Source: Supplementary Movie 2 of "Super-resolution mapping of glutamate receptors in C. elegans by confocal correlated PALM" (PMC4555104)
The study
The authors combine photoactivated localization microscopy (PALM) with confocal microscopy to map the glutamate receptor subunit GLR-1 in whole, chemically fixed C. elegans. The worms carry a transgene for GLR-1 fused to mEOS2, a protein that 405 nm light converts from green to red fluorescence, under the glr-1 promoter.

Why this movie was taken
It shows raw camera signal of the kind used for PALM, before localization or image reconstruction. It is a single greyscale panel, 201 frames, presumably the red form of mEOS2 excited at 561 nm. The worm was fixed with formaldehyde (with or without glutaraldehyde), attached to poly-L-lysine-coated glass and embedded in CyGEL, so it is not alive. The body region, depth, exact strain, illumination mode and frame interval are not stated for this movie. There is no scale bar or clock; PALM pixels were 107 nm or 100 nm depending on the microscope used.

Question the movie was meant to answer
What does the raw fluorescence signal look like over time in the fixed worm, and how does it compare with the background?

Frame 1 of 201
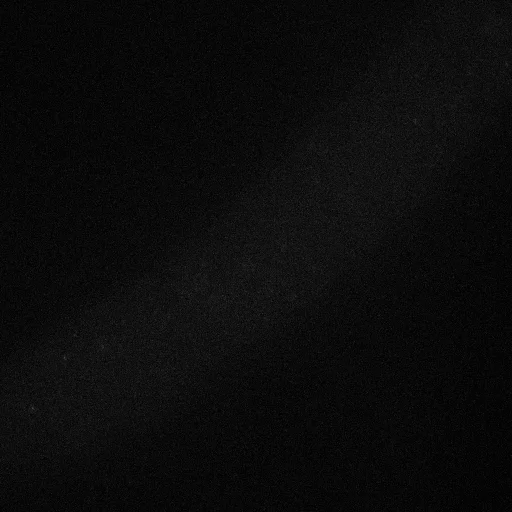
The system is the glutamate-signalling circuitry of a fixed C. elegans, viewed through its receptor subunit GLR-1. GLR-1 helps form AMPA-type, glutamate-gated cation channels. In living worms, the command interneurons that drive forward and backward movement make it in their cell bodies, and motors carry it along neurites in the ventral nerve cord, where it clusters at synapses and also cycles through internal membranes. Fixation has stopped that traffic, so any flicker here should come from mEOS2 photophysics rather than receptor movement. Each tag is green until 405 nm light cleaves its backbone next to the chromophore and makes it red; the red form then emits, blinks and finally bleaches. PALM needs few red molecules on at once, so that each can be located separately.

At this moment almost all tags appear dark in the red channel, either unconverted, blinked off or bleached. The worm's body shows only as a faint, diffuse band, probably autofluorescence from tissue and fixative plus out-of-focus light, against darker surrounding gel. A few weak points near one end of the body and one or two toward the other could be single red mEOS2 molecules or small groups, but one frame cannot separate them from autofluorescent specks. No neurite or synaptic cluster can be recognised yet.

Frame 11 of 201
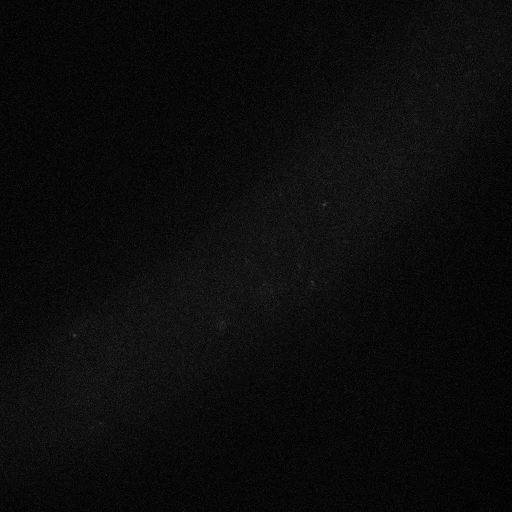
Individual red mEOS2 tags are probably switching on and off while the GLR-1 they mark stays locked in place by fixative. Most of the points seen earlier have gone and others have lit up within the body. One point midway along the worm lights, vanishes, returns for several frames and is dark again now, while another nearby is still on. Near one end, a site faintly lit at the start reappears several times. A close neighbour comes on at frame 2, outshines it and goes out after frame 5, without either shifting. Returning to the same spot fits one molecule blinking, or different tags in one receptor cluster taking turns; moving receptors would shift.

This weakens the earlier alternative of steady autofluorescent specks, though some tissue fluorophores also flicker. A broader, blurred spot now visible is probably an emitter out of focus. The body's diffuse glow barely changes, so it is mostly background. The points are too few to trace a neurite.

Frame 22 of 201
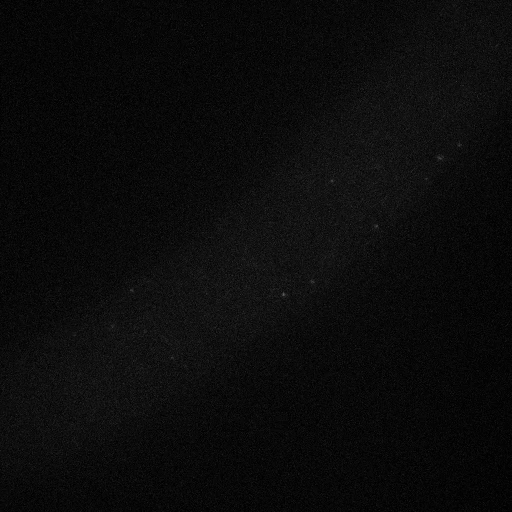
Single mEOS2 tags are probably still lighting and going dark in turn, so a changing sample of the fixed GLR-1 is revealed. One mid-body site stays on through most of the interval, weakening at frames 12 and 14 and recovering each time, then is dark by frame 20. A separate site a short distance away is then lit, more likely a different tag than a shifted receptor. Another site near the body margin goes dark and later relights in place, supporting blinking or several tags within one cluster. The site near one end is lit in nearly every frame, dipping at 14, so it now behaves less like a lone brief tag and more like a long-lived one, a cluster or a flickering speck.

By now about half a dozen points lie in a loose row along one margin, parallel to the body axis. A nerve cord carrying GLR-1 clusters could give this arrangement, but autofluorescence in the body wall could too, and other emitters lie off the row. The earlier blurred emitter has gone dark, while the diffuse body glow persists, as expected for background.

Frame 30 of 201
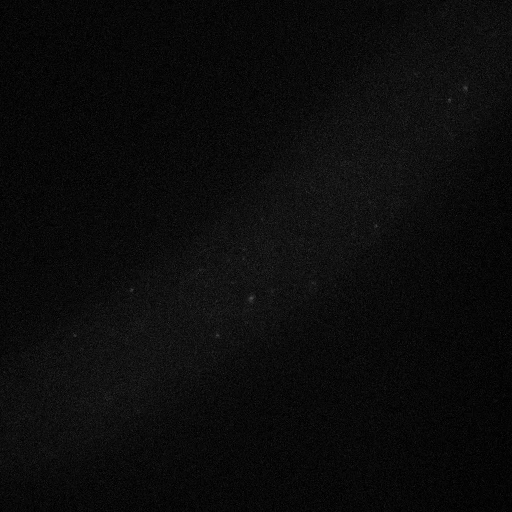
The red mEOS2 population seems to be turning over quickly, each tag giving a brief sample of where fixed GLR-1 sits. Two bright mid-body emitters from frame 22 weaken and are dark by frame 27, while one near the margin fades by frame 26, flashes again in the same place at frame 27 and is gone by frame 29. Around frame 26 few points are lit; then several light up close together mid-body, and a pair appears toward one end. This dip needs no change in the tissue, since independent switching makes the number of lit tags vary by chance.

One site near the margin stays lit in every frame seen here. It could be a long-lived red molecule, several tags taking turns in a receptor cluster, or a stable autofluorescent speck, so that last possibility remains open for this site. The earlier row along the margin is only partly relit, and new emitters lie off it, so a nerve cord is still unproven.

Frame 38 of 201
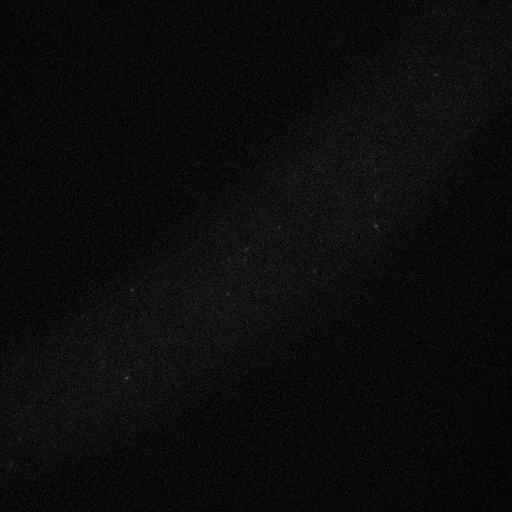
The fixed GLR-1 pool is still being sampled a few tags at a time. The bright mid-body emitter and a neighbour toward the margin stay lit until frame 33, then both are dark at frame 34. The pair toward one end has gone by frame 31. Sites a little farther inside the body take over, one brightening from frame 34 to 35 and dark by frame 37.

Another mid-body site is lit from frames 33 to 35, dark at 37 and faintly back at 38, and a point on the opposite margin also fades and relights in place. mEOS2 is known to return from dark states, so one molecule can give several flashes (PMC3144238); counting flashes would therefore overestimate receptors.

The margin site noted before is lit in every frame and varies only a little around one level. That steadiness fits one long-lived red molecule at least as well as several tags taking turns in a cluster, and a stable autofluorescent speck is not yet excluded. No continuous neurite appears yet.

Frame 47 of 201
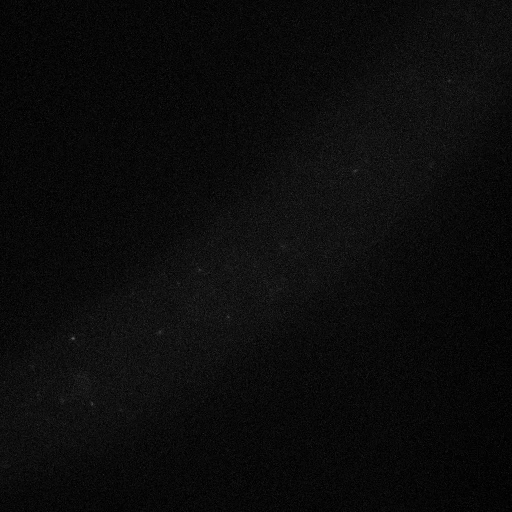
The fixed GLR-1 pool keeps being sampled by brief tag emission, and the persistent margin site has now switched off. It stays lit to frame 40 and is dark from 41 in every frame that follows. Ending within a frame or two after a long, fairly level emission is what one red mEOS2 molecule does when it bleaches or enters a dark state; a cluster whose red tags have run out, or a bleached speck, would also fit. A steady autofluorescent speck does not.

Mid-body, one tag flares at frame 39, weakens and is dark by 43. Several emitters light close together at frame 41, perhaps neighbouring receptor clusters. One of these is dark at 43 and returns in place at 44 and 45, as a blinking tag or tags sharing a cluster would. The brightest flash comes at frame 45 near the margin and is much weaker by 47, when a diffuse patch nearby probably marks out-of-focus emission. The body glow stays steady, and the scattered sites trace no neurite.

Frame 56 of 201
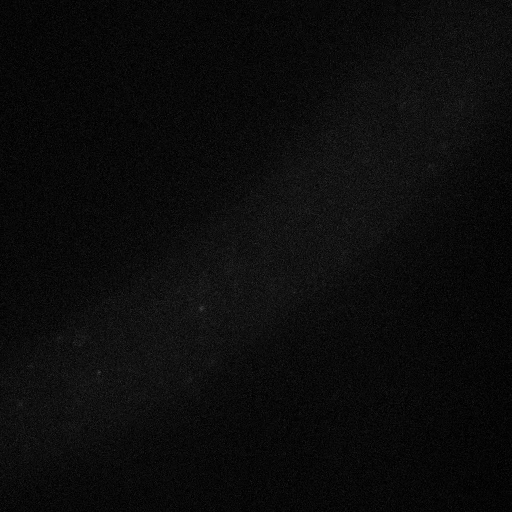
Fixed GLR-1 continues to be sampled by short-lived tag emission, and one mid-body neighbourhood is now visited repeatedly. A tag there stays lit from frame 47, brightens at 49, and is gone from its exact spot by 50. Slightly offset sites flash around it at 50, 51 and 53, two are lit at 55, and all are dark at 56. Because fixed receptors should not wander, these are more likely different tags in a local patch, perhaps one or more receptor clusters, than one moving molecule.

Next to this patch, a separate site comes on at 52 and is lit in every frame to 56. Across the body from it, a tight trio appears at 50; two of its positions are lit again at 52 beside a new point, and one of them was already lit at 48. That makes a second place where emission recurs, rather than a single coincidence. The strong flash near the far end at 49 is gone by 50. The diffuse patch from 47 has also faded by 49, as expected of transient out-of-focus emission rather than fixed autofluorescence. A pinpoint outside the worm at 53 is probably camera noise or contamination, so not every flash is GLR-1.

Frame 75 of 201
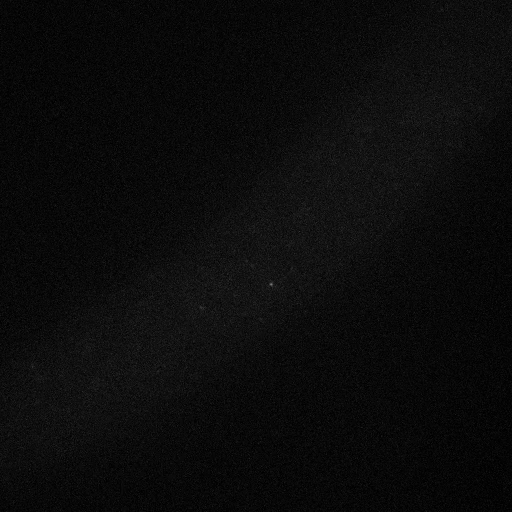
The fixed GLR-1 continues to be sampled a few tags at a time, but one mid-body site, probably the one beside the patch noted earlier, now stands out by staying on. It is lit in every frame from 56 to 75, weakening and recovering without moving, so the receptor and tissue look well immobilised. A long-lived red mEOS2, several tags in a cluster, or an autofluorescent speck could all explain this.

Another site, closer to one end, is barely visible at 62, distinct from 64, about twice as bright by 68, strongest at 71 and abruptly gone at 73. A lone tag usually switches in one step, so this rise hints at several overlapping tags, perhaps in a receptor cluster slightly out of focus; the sudden end would then need them to go dark together, so one emitter that changes brightness remains possible.

Elsewhere turnover is fast: a bright flash at 59 is gone by 62, a site lit at 65 returns in place at 72, and a new mid-body tag lights at 75. The diffuse body glow stays steady, and no neurite is traced.

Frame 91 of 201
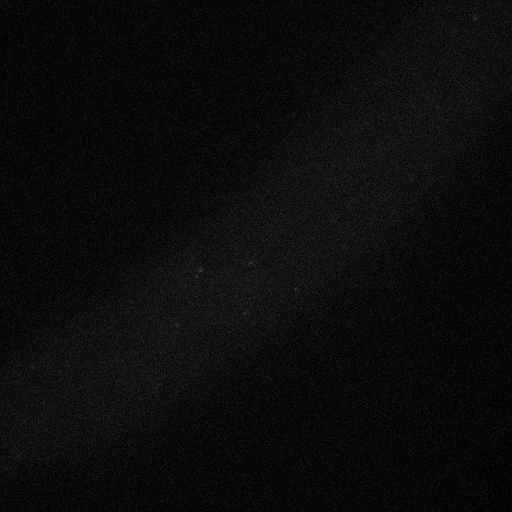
Both sites that stood out at frame 75 have now gone dark while the fixed GLR-1 around them continues to be sampled. The weaker is the long-lived one: it stays lit in every frame, fades after 80 and is off at 86, so a steady autofluorescent speck has become less likely. A red mEOS2 that bleached or entered a dark state would fit, as would a cluster whose red tags ran out or a speck that bleached. The brighter behaves differently. It is lit at 75, 78, 80 and 81, while a point about half a micrometre away lights in its place at 76 and 79. Fixed receptors should not hop back and forth, so at least two tags, perhaps in one receptor cluster, are likelier; both positions are dark from 82.

A strong flash near the margin, toward one end, peaks at 80 and is barely visible at 83. A short, elongated signal mid-body at 83 is probably neighbouring tags overlapping, since it is too brief and isolated to establish a neurite. Few tags are lit at 86 and 88; at 90 one mid-body tag gives the interval's brightest flash, and several return at 91, including a close pair. One site reuses its position from 83. Chance switching explains this lull, because the body glow stays steady.

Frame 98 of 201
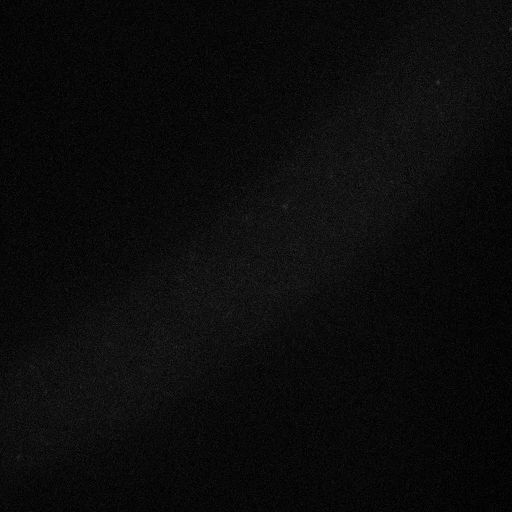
Single mEOS2 tags still appear to turn over quickly, and two kinds of blinking stand out here. The tags lit mid-body at frame 91 are nearly all dark by 92. One of them relights in place at 96 and is faint at 97, as expected for a molecule leaving a dark state, or for another tag in the same receptor cluster. Nearby, a patch faintly lit at 91 is lit again at 95 and 96, and is fading by 97.

A site nearer one end, which had flickered weakly in the previous interval, brightens sharply at 92 and 93, is weak at 94 and 95 and is off by 96. Its return in place before the flash suggests one blinking molecule or tags sharing a cluster, rather than a single new activation. Only four points are distinct at 97, then different sites are lit at 98, two of them toward one margin.

By contrast, a site near the margin at one end stays faintly lit throughout, strongest at 93. A GLR-1 cluster or an autofluorescent speck could explain it. The body glow holds steady, and no neurite is traced.

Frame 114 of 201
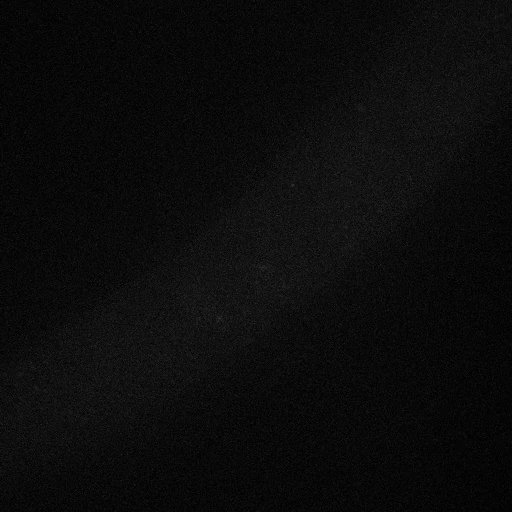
The fixed GLR-1 pool is still being sampled by brief tag emission, and the current emitters appear to lie at different depths. One mid-body site already lit at frame 98 holds its place at 101 and is off by 103. Another near the margin is lit from 101, faint at 106 and dark by 109. Two bright mid-body flashes, at 100 and at 106 to 107, are each soon gone, typical of red mEOS2 entering a dark state or bleaching, while a site toward one end stays lit from 102 to 108.

A new mid-body site lights at 107 and is seen in place to 114, blurring briefly at 110 and weakening at the end. This could be a long-lived tag or several in a receptor cluster. Farther along the body, a broad patch at 109, probably out-of-focus emission, gives way to a sharper, slightly offset point at 111. Because fixed receptors should not move, a different tag is likelier.

The faint end site near the margin goes dark at 100, flares in place around 104 and 105, and is dark again from 108, making a steady autofluorescent speck less likely. The body glow is unchanged, and no neurite is traced.

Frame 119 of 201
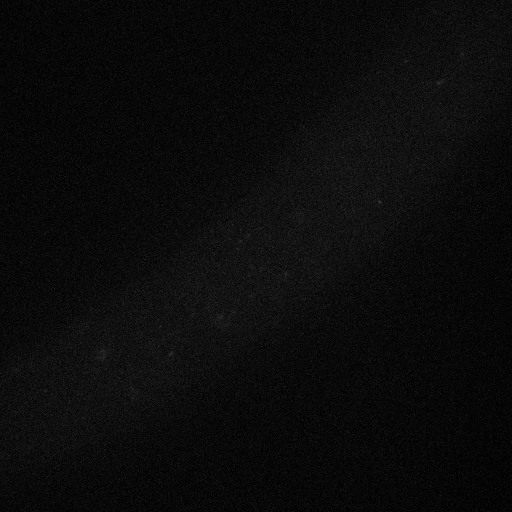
The fixed GLR-1 pool is still being sampled by brief tag emission, but one mid-body neighbourhood now looks more like a local concentration of tags than a lone molecule. The site that was weakening at frame 114 is faint at 115, then persists as a soft patch through 119. Different points flash beside it at 115 and 116. Several overlapping tags in one or more receptor clusters, slightly out of focus, would fit; long-lived autofluorescence with separate tags nearby is still possible.

Elsewhere emission is sharper. One bright flash is seen only at 117 in this interval, but it falls on a spot that had already lit many times, among them the tight trio of frame 50, so it marks a reused place rather than a tag's only appearance. Another site, near the margin, switches on by 116 and holds its place through 119, consistent with immobilised receptors. A third, lit from 117, is weaker and slightly elongated by 119, probably as a neighbouring tag overlaps it rather than because GLR-1 moves. New emitters light toward one end at 119. The steady body glow points to stochastic switching, and no neurite is traced.

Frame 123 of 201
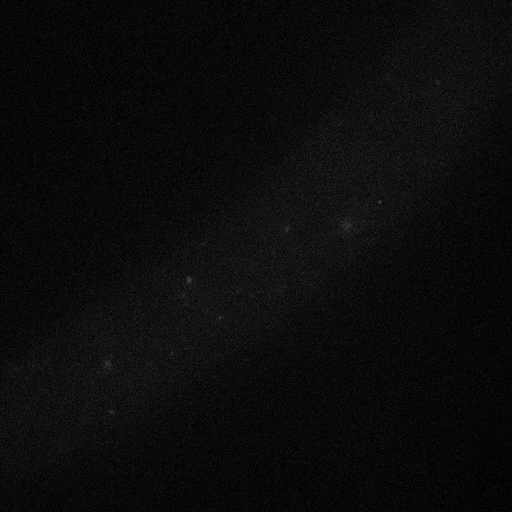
The fixed GLR-1 pool is still being sampled by brief tag emission, and the mid-body neighbourhood that was a soft patch at frame 119 now looks more strongly like several tags close together. A sharp point lights just beside the patch at 121 and is gone at 122, while emission at the original position is seen again at 122 and 123. Fixed receptors should not hop out and back, so different tags, perhaps in one or more receptor clusters, are likelier.

The margin site holds its place throughout. The site that looked elongated at 119 is compact from 120 and faint by 123, which supports a neighbouring tag having overlapped it briefly. Another mid-body tag strengthens to a peak at 121 and is dark at 122, as in bleaching or entry into a dark state.

A broad emitter appears at 122 and persists, probably out of focus, and a bright site with faint neighbours lights mid-body at 123. The body glow stays steady, and no neurite is traced.

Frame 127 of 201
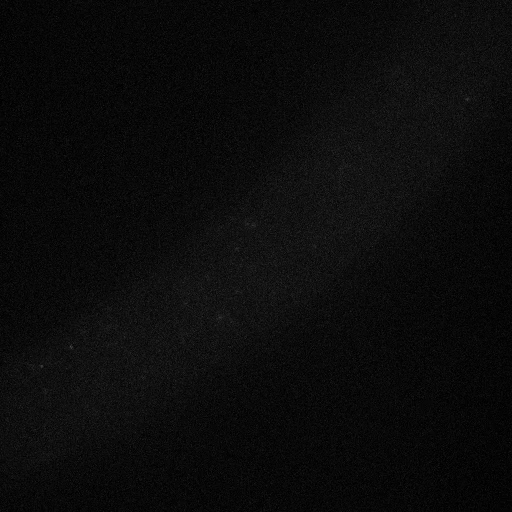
The fixed GLR-1 pool turns over its emitters: most tags lit at frame 123 go dark and others take their place, so about a dozen points are lit at 127, nearly as many as at 123, though fewer are strong. The bright mid-body site weakens through 124 and 125, is faint at 126 and dark at 127, without moving. One red mEOS2 usually stops in a single step, so this stepwise loss hints at several tags in one receptor cluster, although blinking within exposures could also dim a lone tag.

The broad emitter fades over the same frames and is gone by 126, as out-of-focus tags going dark or a bleaching autofluorescent speck would. Another mid-body site holds its place throughout, weak at 124 and recovering, so the tissue remains immobilised.

New emission appears mid-body at 126 as a faint patch and looks like a close pair at 127, probably neighbouring tags. Isolated tags light toward both ends. The body glow stays steady, favouring chance switching, and no neurite is traced.

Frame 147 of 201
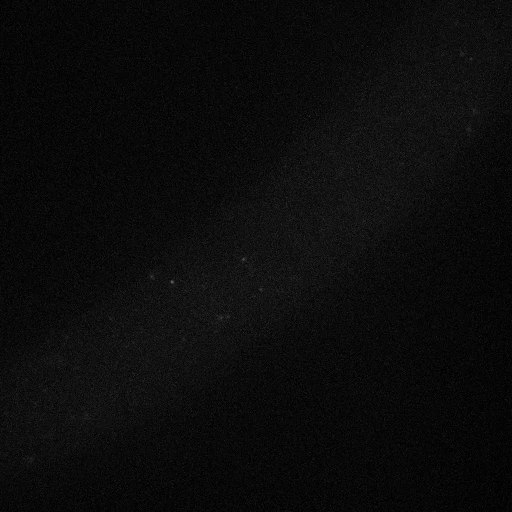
One mid-body site, probably the one that held through frame 127, stays lit without moving in every frame to 147, while the fixed GLR-1 tags around it turn over. A neighbour lights beside it at 144, and another, closer, makes a pair at 147. The main site could be a receptor cluster whose tags take turns, though a long-lived red mEOS2 or an autofluorescent speck remains possible.

The close pair seen at 127 is gone by 130, and a broad, probably out-of-focus emitter appears at 130 only to be gone by 134. A bright tag at 134 is dark at 137, when few are lit. Emission then surges from 139 and peaks at 142, when several bright tags light together around the same mid-body region, before falling at 144. Among them is a close pair at 140, one of whose members sits where earlier flashes had occurred; it fades to near background at 144 and is bright again in place at 147, as a blinking tag or tags sharing a cluster would be.

By 147, several weak emitters have appeared toward one end. The body glow is steady, so the lull and surge need only chance switching, and no neurite is traced.

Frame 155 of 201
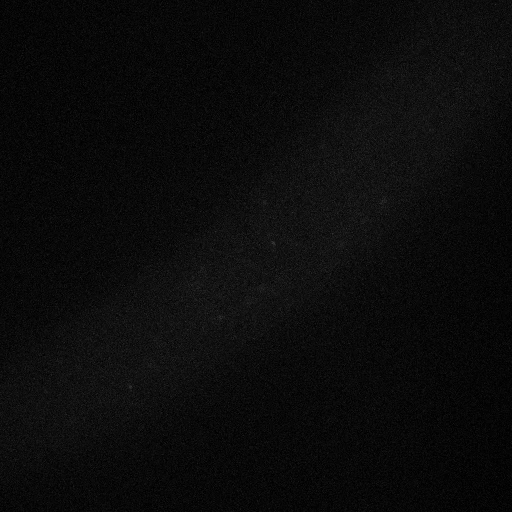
The fixed GLR-1 pool falls into a lull, from 19 distinct points at frame 147 to about six at 150 to 153 and five at 155, yet it keeps revisiting a few locations, as blinking red mEOS2 or clustered tags would. Two sites lit at 147, one mid-body near the margin and one toward an end, are not visible from 150 to 152 but are relit in place at 154, then gone by 155. One returning molecule or different tags in one cluster would each fit.

The long-lived mid-body site still holds its place, strongest at 151 and faint at 154 and 155. Its neighbour is absent at 148 and back at 150 and 151; slightly offset emission follows at 152 and 154, more likely another tag than a moved receptor. That favours a local cluster, although autofluorescence could still underlie the persistent site.

A soft site on the margin persists from 151, probably slightly out of focus, and a bright mid-body tag at 154 is weaker at 155. The body glow is steady while so few tags are lit, as background should be, and no neurite is traced.

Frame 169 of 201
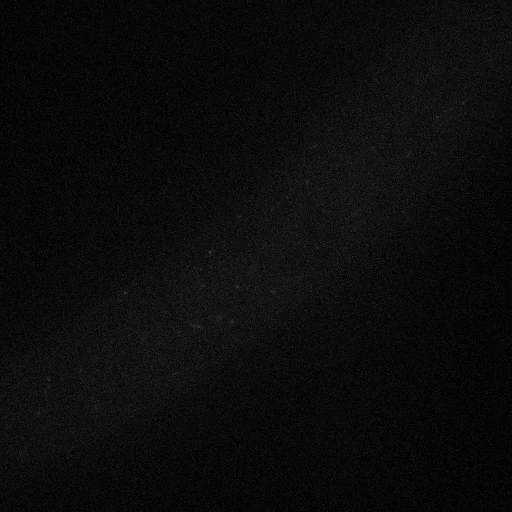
The fixed GLR-1 pool is still being sampled by brief tag emission, and the long-lived mid-body site remains the most revisited spot. It holds its position in every frame seen to 169, bright at 157 and faint around 162 and 164, while different points light around it at 157, 160 and 169. A neighbour strengthens from 160 to 162 and is gone by 164. Several tags in or near one receptor cluster fit well, though autofluorescence could still contribute to the persistent emission.

The soft margin site weakens at 157, peaks around 160 to 162 and is off at 164, so it was not a steady speck. Three mid-body points light at 164; only the middle one is off by 167, and all are dark by 169, as independently switching red mEOS2 would be. Another site lit at 157 and not distinct at 160 is relit in place at 167 and 169, fitting blinking or shared-cluster tags.

By 169 many weak emitters are scattered along the body. Its diffuse glow is steady, and no neurite is traced.

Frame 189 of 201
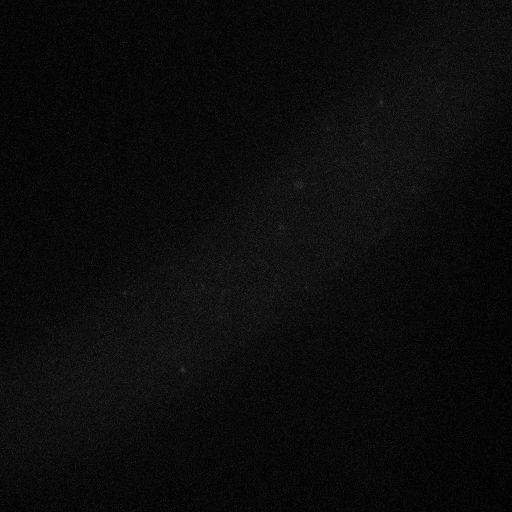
The fixed GLR-1 pool is still sampled in brief bursts, and from 183 to 186 it reaches its busiest, with 22 distinct points at 184 against about eight at 187. A site on the body margin toward one end stands out for repeated emission. It is lit at frame 169, strong at 172, not distinct at 176, then back in place at a lower level from 179 to 189. Returning red mEOS2 or tags taking turns in a receptor cluster would fit, though flickering autofluorescence is not excluded.

At 179 several points line up briefly beside it, parallel to the body axis. GLR-1 clusters along a neurite could do this, but only one neighbour is still visible at 182, so a nerve cord remains unproven. What is probably the long-lived mid-body patch fades to a soft glow by 179. A sharp point just beside it flashes at 181 and 182, is dark from 183 to 185, relights in place at 186 and is gone by 187. That return is what a blinking tag, or two tags in one cluster, would give, and is likelier than a moved receptor.

Several tags lit at 182 and 186 are off by 189, when a broad, probably out-of-focus emitter is present. The body glow is unchanged through the burst, which still favours chance switching.

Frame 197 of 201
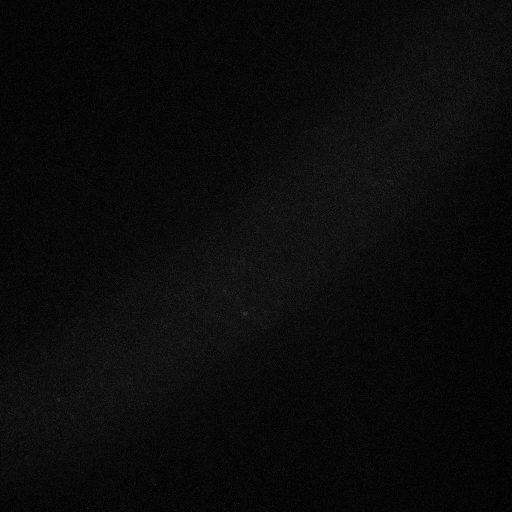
The fixed GLR-1 pool thins to very few emitting tags by frame 197, although some places are revisited along the way. Inside the body toward one end, a site lit at 190 holds its position through 193, is dark at 194, relights in place at 196 and is gone by 197. A close neighbour appears only at 192 and 193. Blinking red mEOS2 tags, perhaps sharing a receptor cluster, would fit both.

Mid-body, one site stays lit from 190 to 194 and is then lost or barely detectable. A second lights beside it at 193, peaks at 194 and weakens without moving, making it the clearest emitter left at 197.

The margin site that persisted to 189 is faint at 190 and off by 192, which argues against steady autofluorescence. The broad emitter lasts through 192 and is gone at 193. Earlier lulls recovered, so this one may be chance; depletion of red tags cannot be judged from so few frames. The body glow persists as tags go dark, supporting its reading as background.

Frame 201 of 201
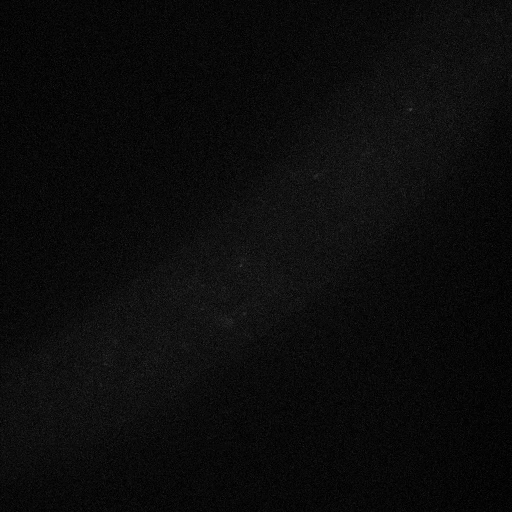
The fixed GLR-1 pool is still yielding fresh emission at the end, so the near-dark state at frame 197 looks like a chance lull rather than exhaustion of red tags. The clearest mid-body emitter is off by 198 and faintly back in place at 201, as a blinking mEOS2 or another tag in the same receptor cluster would be. Beside it, where the long-lived mid-body site had been, a broad patch builds from 199 and persists to 201, probably several overlapping tags or emission out of focus.

Near one margin, a site is lit from 198 to 200 and gone at 201, while a neighbour lights at 199 and holds its position. Toward one end, another site is faint at 199 and strongest at 201, whereas a soft patch seen there at 199 and 200 disappears.

Throughout the movie, a typical distinct point rises above its surroundings by about twice the level of the body glow, and the brightest by five times or more, while many weaker ones are close to the noise. Brief emission at fixed positions fits immobilised, photoswitching GLR-1 tags, but these raw frames alone establish neither synapses nor a nerve cord.

